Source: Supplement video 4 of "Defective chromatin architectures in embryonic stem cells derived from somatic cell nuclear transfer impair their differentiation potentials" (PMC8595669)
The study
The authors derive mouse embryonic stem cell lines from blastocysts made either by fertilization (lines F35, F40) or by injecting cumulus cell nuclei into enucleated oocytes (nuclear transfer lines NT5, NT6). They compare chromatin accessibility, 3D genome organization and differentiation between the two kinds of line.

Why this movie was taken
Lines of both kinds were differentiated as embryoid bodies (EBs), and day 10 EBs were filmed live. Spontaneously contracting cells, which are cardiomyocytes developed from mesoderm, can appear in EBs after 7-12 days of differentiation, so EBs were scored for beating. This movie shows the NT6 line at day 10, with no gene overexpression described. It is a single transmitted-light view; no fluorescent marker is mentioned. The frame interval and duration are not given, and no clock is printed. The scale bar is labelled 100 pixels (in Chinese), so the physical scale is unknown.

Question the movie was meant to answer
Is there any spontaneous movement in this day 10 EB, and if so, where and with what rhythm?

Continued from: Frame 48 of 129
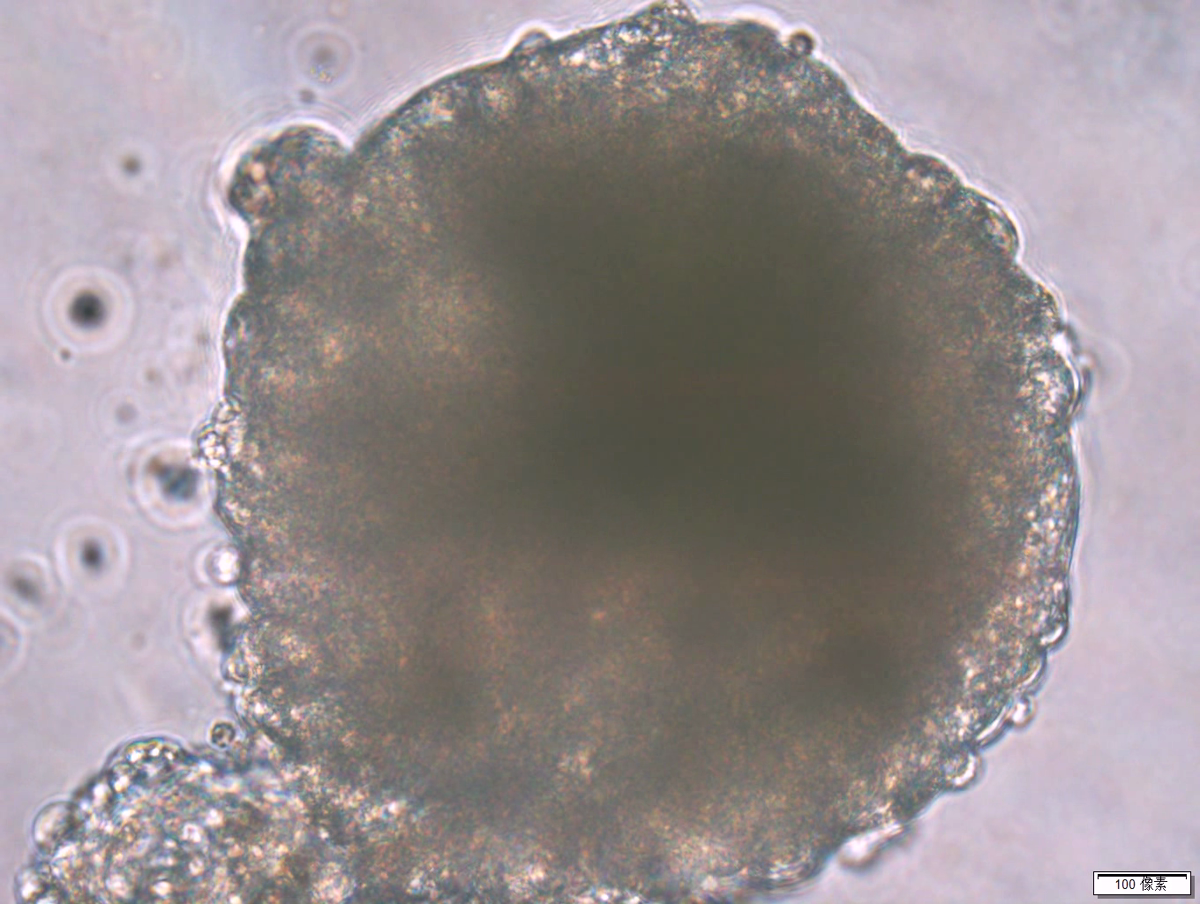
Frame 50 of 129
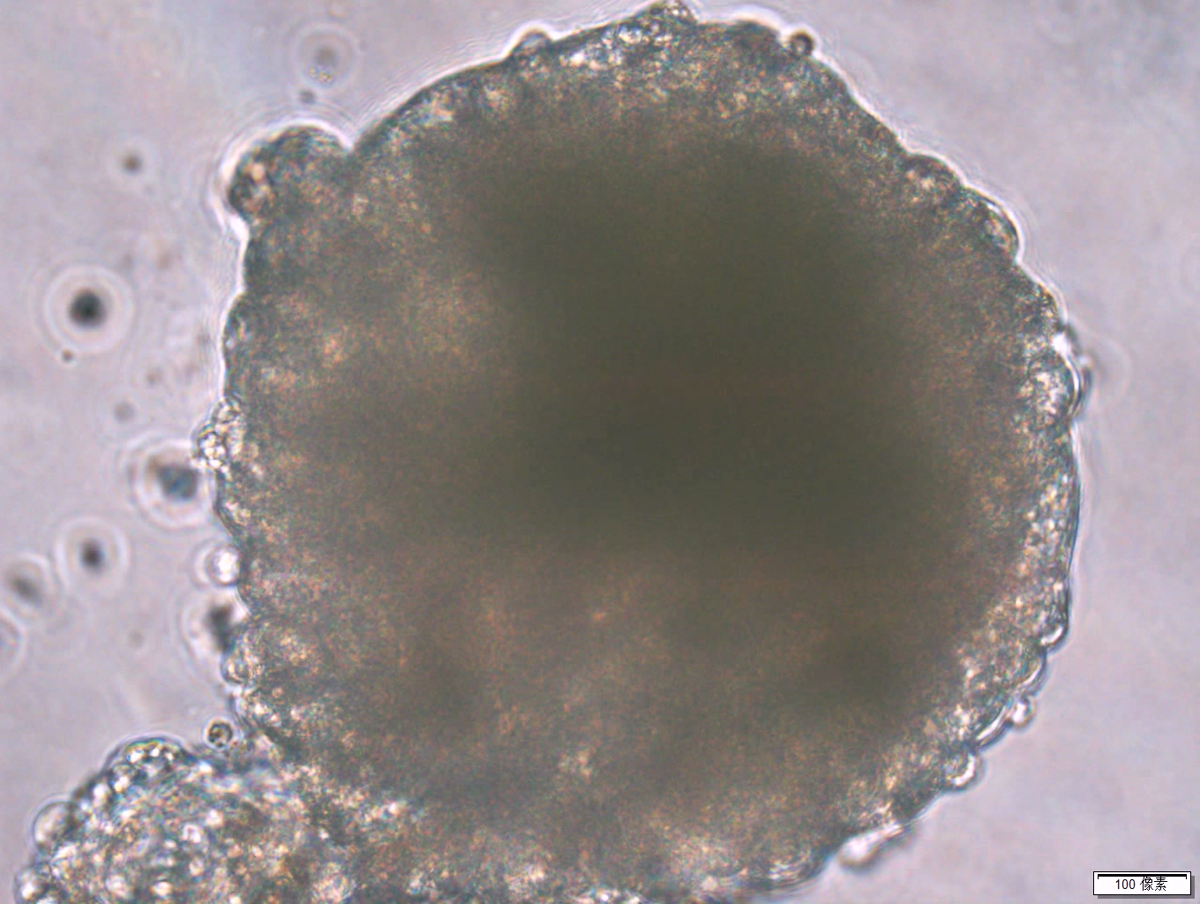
The contractile tissue has contracted again at frame 49, after at least six quiet frames and about when a ten-frame interval predicted. The widest part of the active flank bulges outward as far as in earlier pulls, and the buds further down are drawn up and inward. The opposite margin hardly moves. At frame 50 the tissue is back in its resting position.

The outward bulge is not weakening, and the same flank deforms in the same way, which supports a single, stable contractile site. Pulls at frames 5, 13 and 20, near 30 and 40, and at 49 are seven to ten frames apart, so the rhythm is fairly regular. If these are cardiomyocytes, a calcium transient probably rose and cleared across coupled cells, letting their sarcomeres shorten and relax. The recoil looks faster than before, but the recording seems to skip time just before frame 50, so this does not show quicker relaxation.

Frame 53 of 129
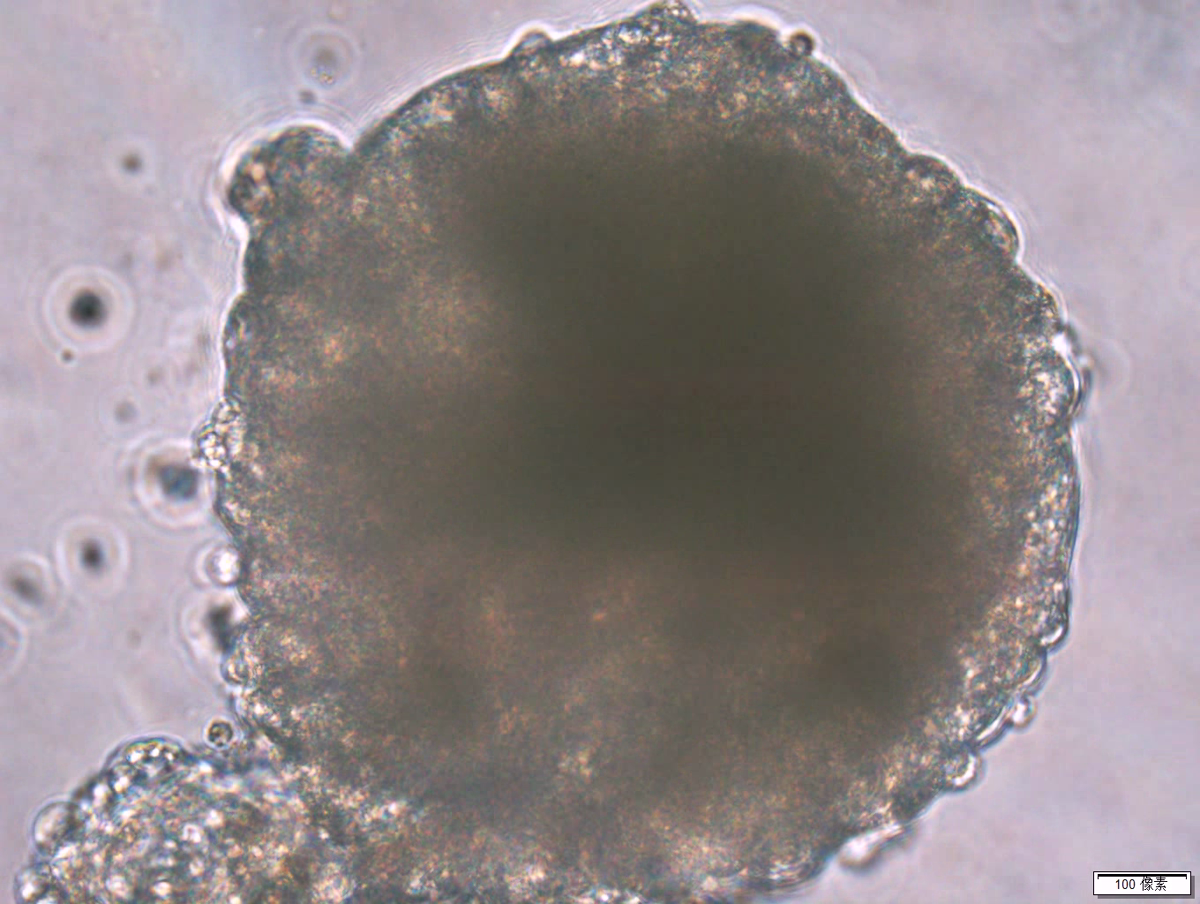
The contractile tissue is at rest at frame 53. The buds on the lower part of the active flank, the rounded cells on its surface and the margin on the opposite side all match their positions at frame 50. The illumination dims here, so the darker core is not tissue movement. The recording repeats one image over frames 50 to 52, so those frames add no evidence of their own.

The pull at frame 49 has left almost no lasting deformation, so the neighbouring tissue springs back nearly elastically. If the pullers are cardiomyocytes, they are probably in diastole, with calcium cleared and pacemaker cells drifting back toward threshold. An interval of nine to ten frames predicts the next pull near frame 58 or 59, a useful test of whether the rhythm is regular.

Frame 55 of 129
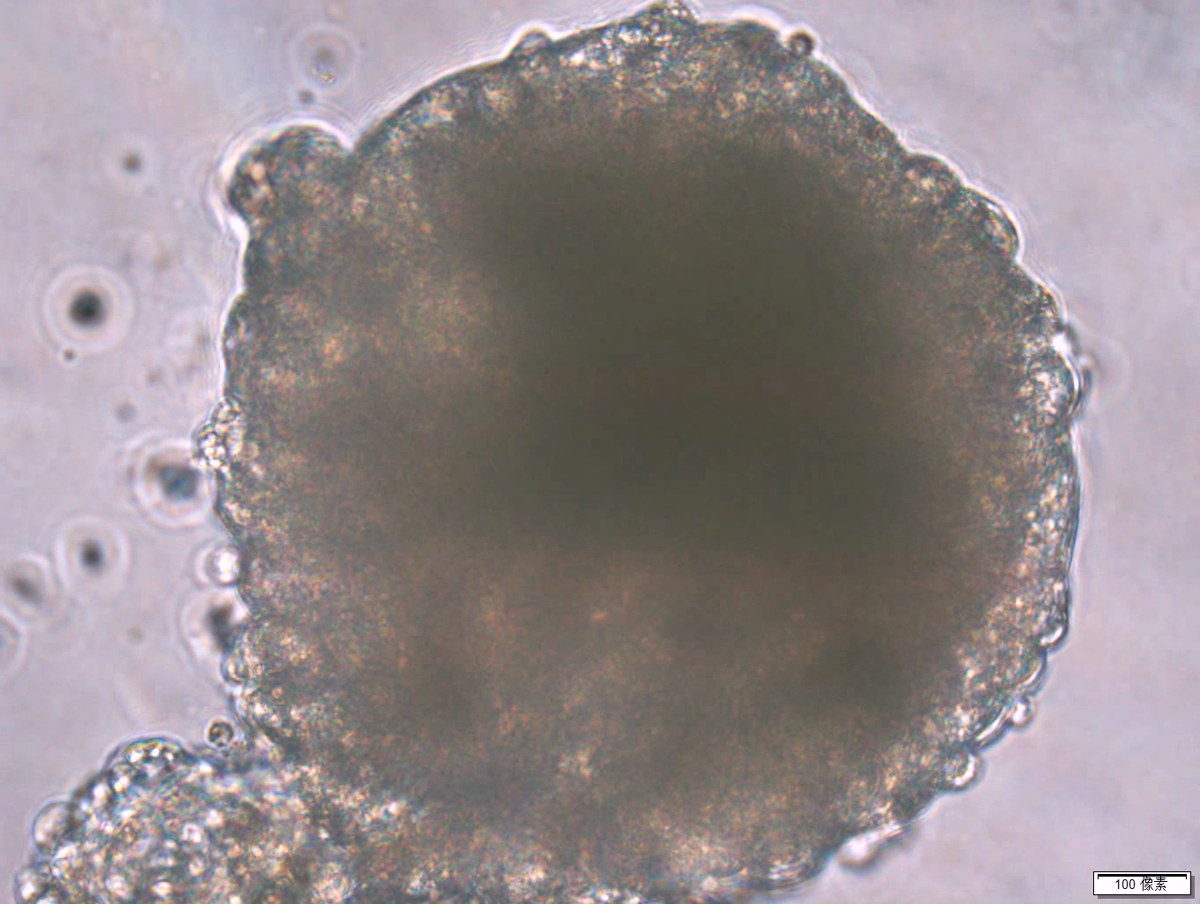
The contractile tissue is still at rest, with no pull in any of the three consecutive frames from 53 to 55. On the active flank the buds, the cluster of rounded surface cells and the rim between them hold their positions, as do the opposite margin and the landmarks just below the dense core. The whole image brightens again without any structure moving, so this is illumination and not a contraction deep inside.

This quiet fits the pause before the pull expected near frame 58 or 59, but it does not yet test the rhythm, because a patch that had stopped or skipped a beat would look the same. If the pullers are cardiomyocytes, their sarcomeres are probably still relaxed, while pacemaker cells may be depolarizing slowly toward threshold. That electrical change would not move the tissue until an action potential triggers calcium release.

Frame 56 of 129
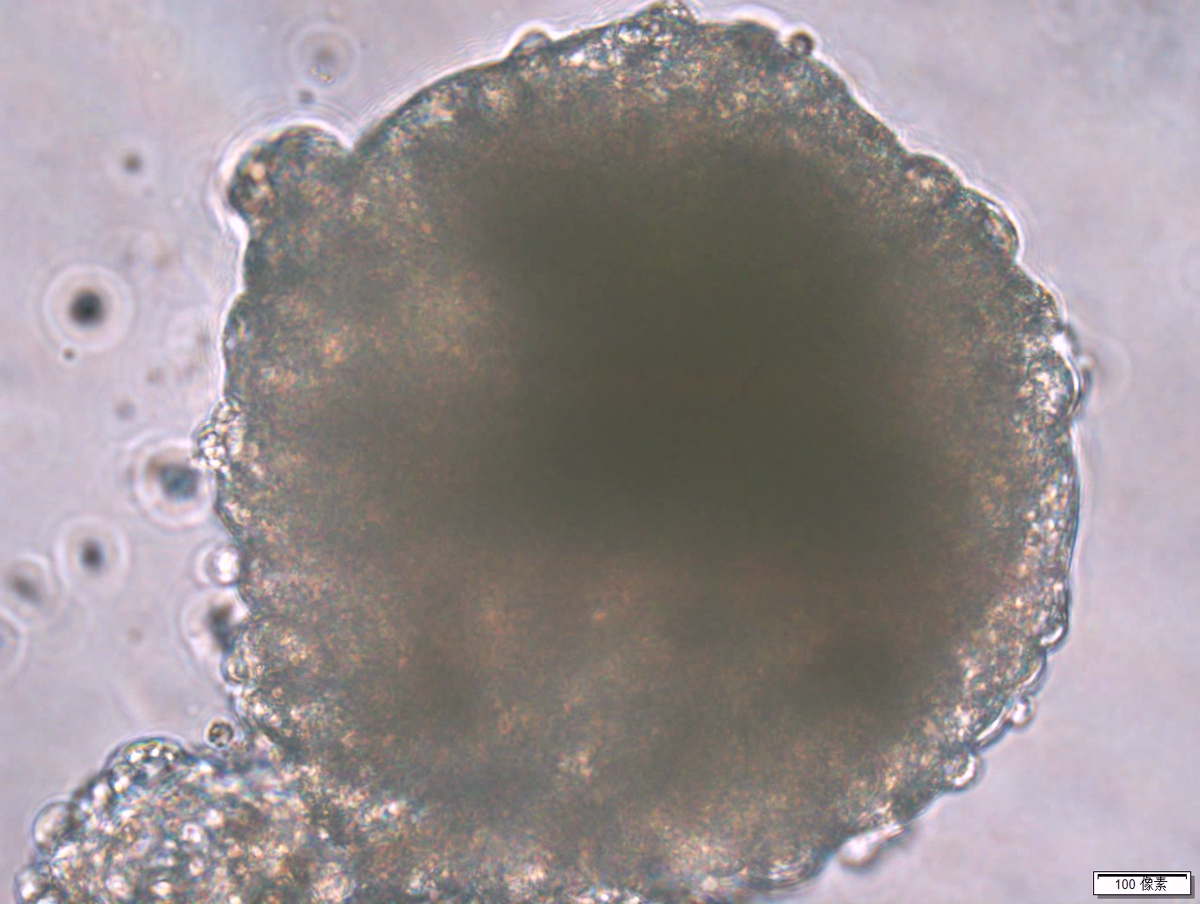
The contractile tissue is still at rest at frame 56. The buds on the active flank, the cluster of rounded surface cells and the rim between them keep their frame 55 positions. A landmark just below the dense core also stays put, and the core's slight change in shading comes without any displacement, so it gives no sign of a contraction inside.

Only seven frames have passed since the pull at frame 49, so this still lies within a normal pause; quiet well beyond frame 59 would point to a missed beat. If the pullers are cardiomyocytes, their pacemaker cells have probably not reached threshold, or an action potential has begun without yet producing enough force to move the tissue; transmitted light cannot separate these.

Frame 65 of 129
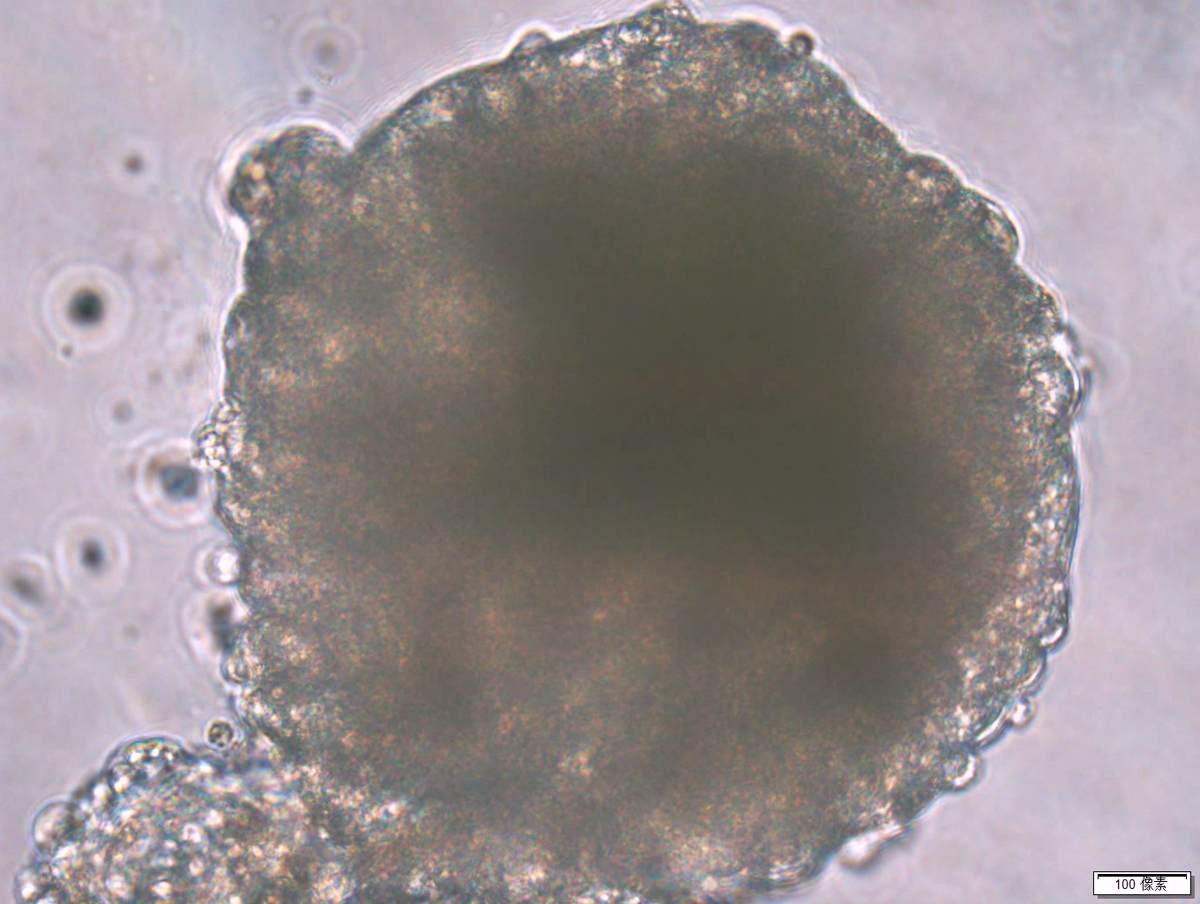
The contractile tissue has pulled once more, at frame 59, and relaxed again. The active flank is at rest through frame 58. At frame 59 its widest part bulges outward and the buds further down are drawn up and inward, fully as far as at frame 49. By frame 60 it has recoiled, and it keeps its resting shape through frame 65. On the opposite side, only small free particles have drifted.

This pull comes ten frames after the one at 49, in line with the intervals since frame 20, so the patch keeps a fairly steady rhythm. If these are cardiomyocytes, the pause is probably set by how quickly pacemaker cells depolarize and reload calcium. In ventricular cells grown from mouse embryonic stem cells, spontaneous beating depends on L-type calcium channels and sodium-calcium exchange and is tuned by calcium release and the pacemaker current (PMC6042741). None of these is measured here. A ten-frame interval predicts the next pull near frame 69.

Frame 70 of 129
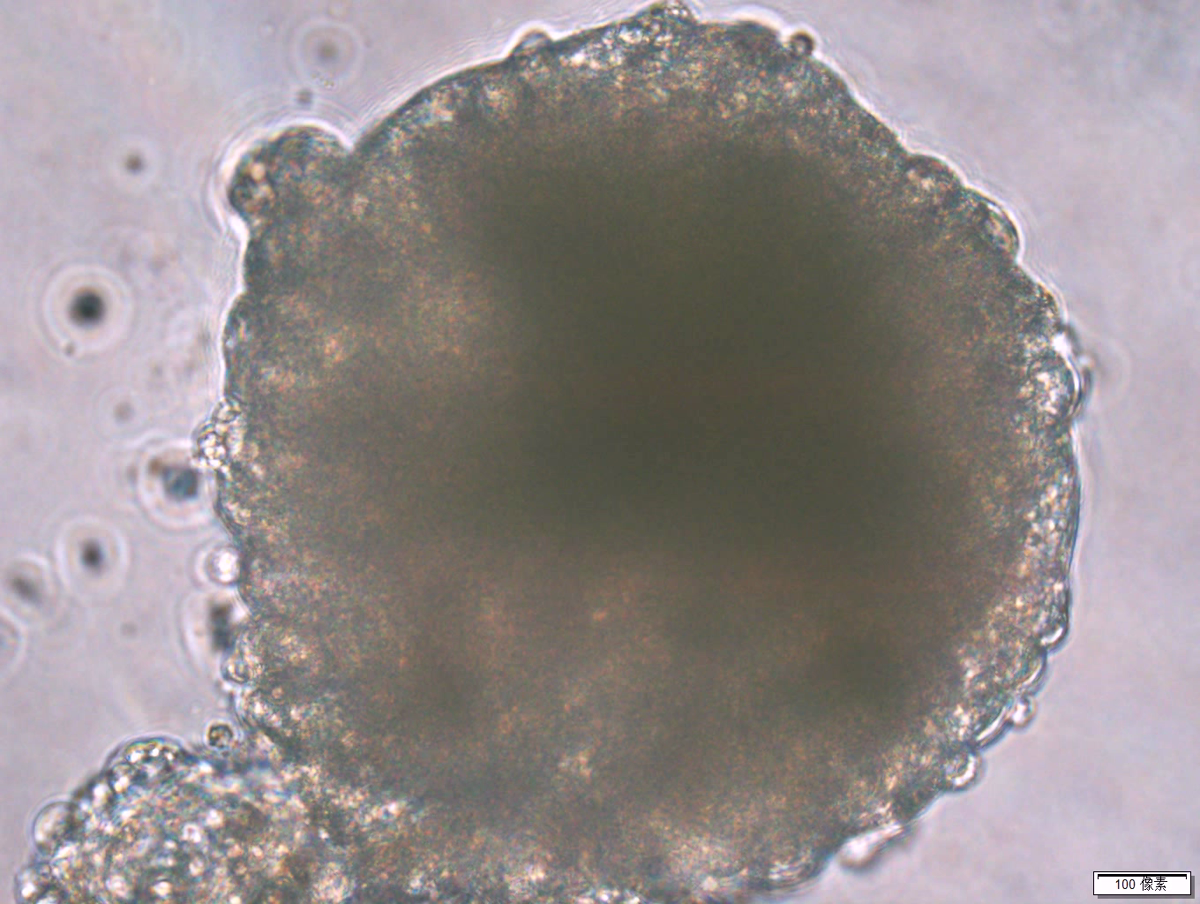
The contractile tissue pulls again at frame 69, just when a ten-frame interval predicted. From frame 65 to 68 the flank keeps its resting shape. At frame 69 its widest part bulges outward and the buds further down are drawn up and inward, a little less than at frame 59; by frame 70 both have returned almost to rest. On the side with the granular lobe, only a loose cell and particles shift slightly in the fluid.

The smaller displacement need not mean a weaker contraction: frame 69 may have caught the patch before its peak, and the recording seems to skip time before frame 70. If the pullers are cardiomyocytes, pacemaker cells are probably reaching threshold at regular times, and excitation is still recruiting the same coupled cells. Three pulls in a row at ten-frame spacing (49, 59, 69) strengthen the case for a rhythm.

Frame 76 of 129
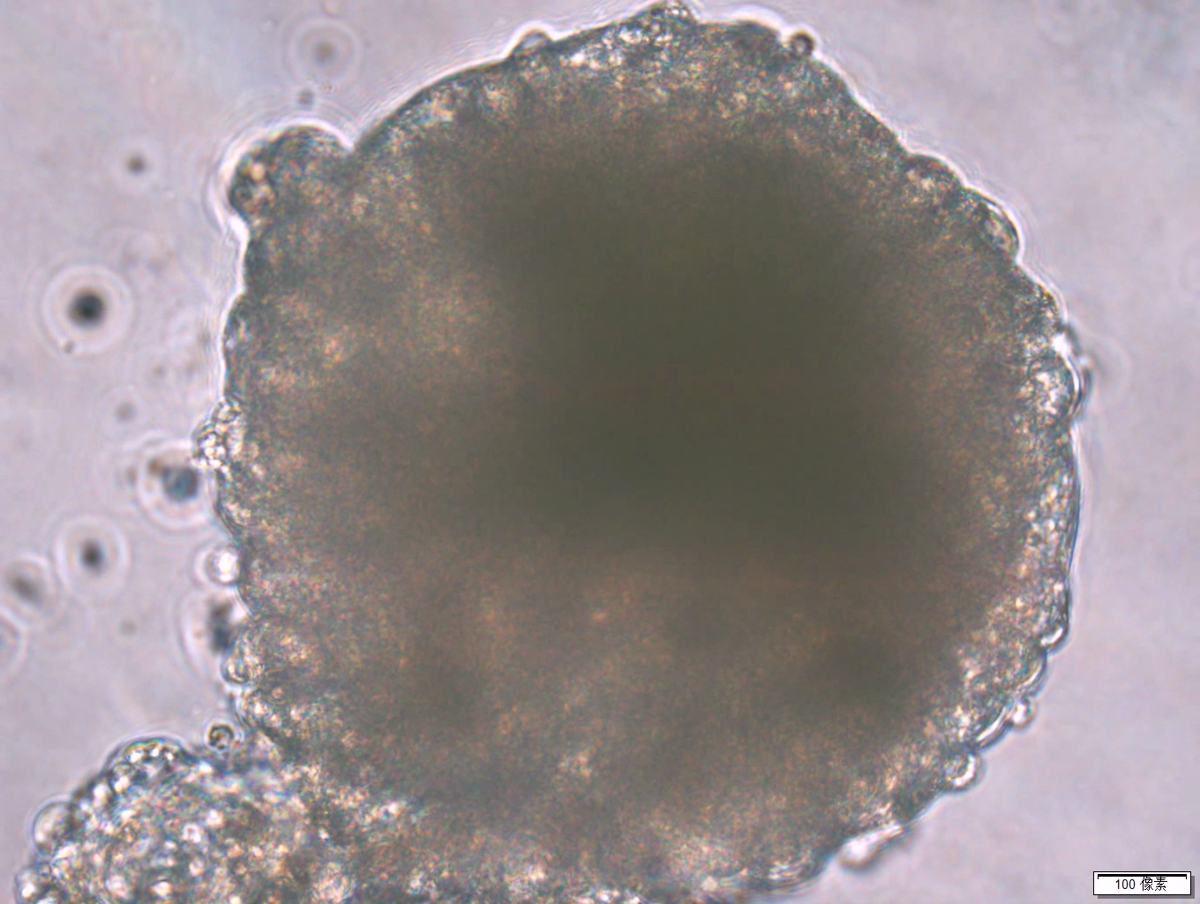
The contractile tissue stays at rest after the pull at frame 69. On the active flank, the widest part of the rim does not bulge and the buds further down are not drawn in at any frame up to 76; they only finish settling over the first few. The rounded surface cells beside the granular lobe also keep their places, and the particles next to them barely move.

The recording repeats one image over frames 70 to 72, so the independent evidence of rest comes from 70 and from 73 to 76. A quiet stretch of this length fits the pause between pulls ten frames apart. If the pullers are cardiomyocytes, they are probably relaxed, with calcium cleared and pacemaker cells depolarizing toward threshold. The next pull should come near frame 79.

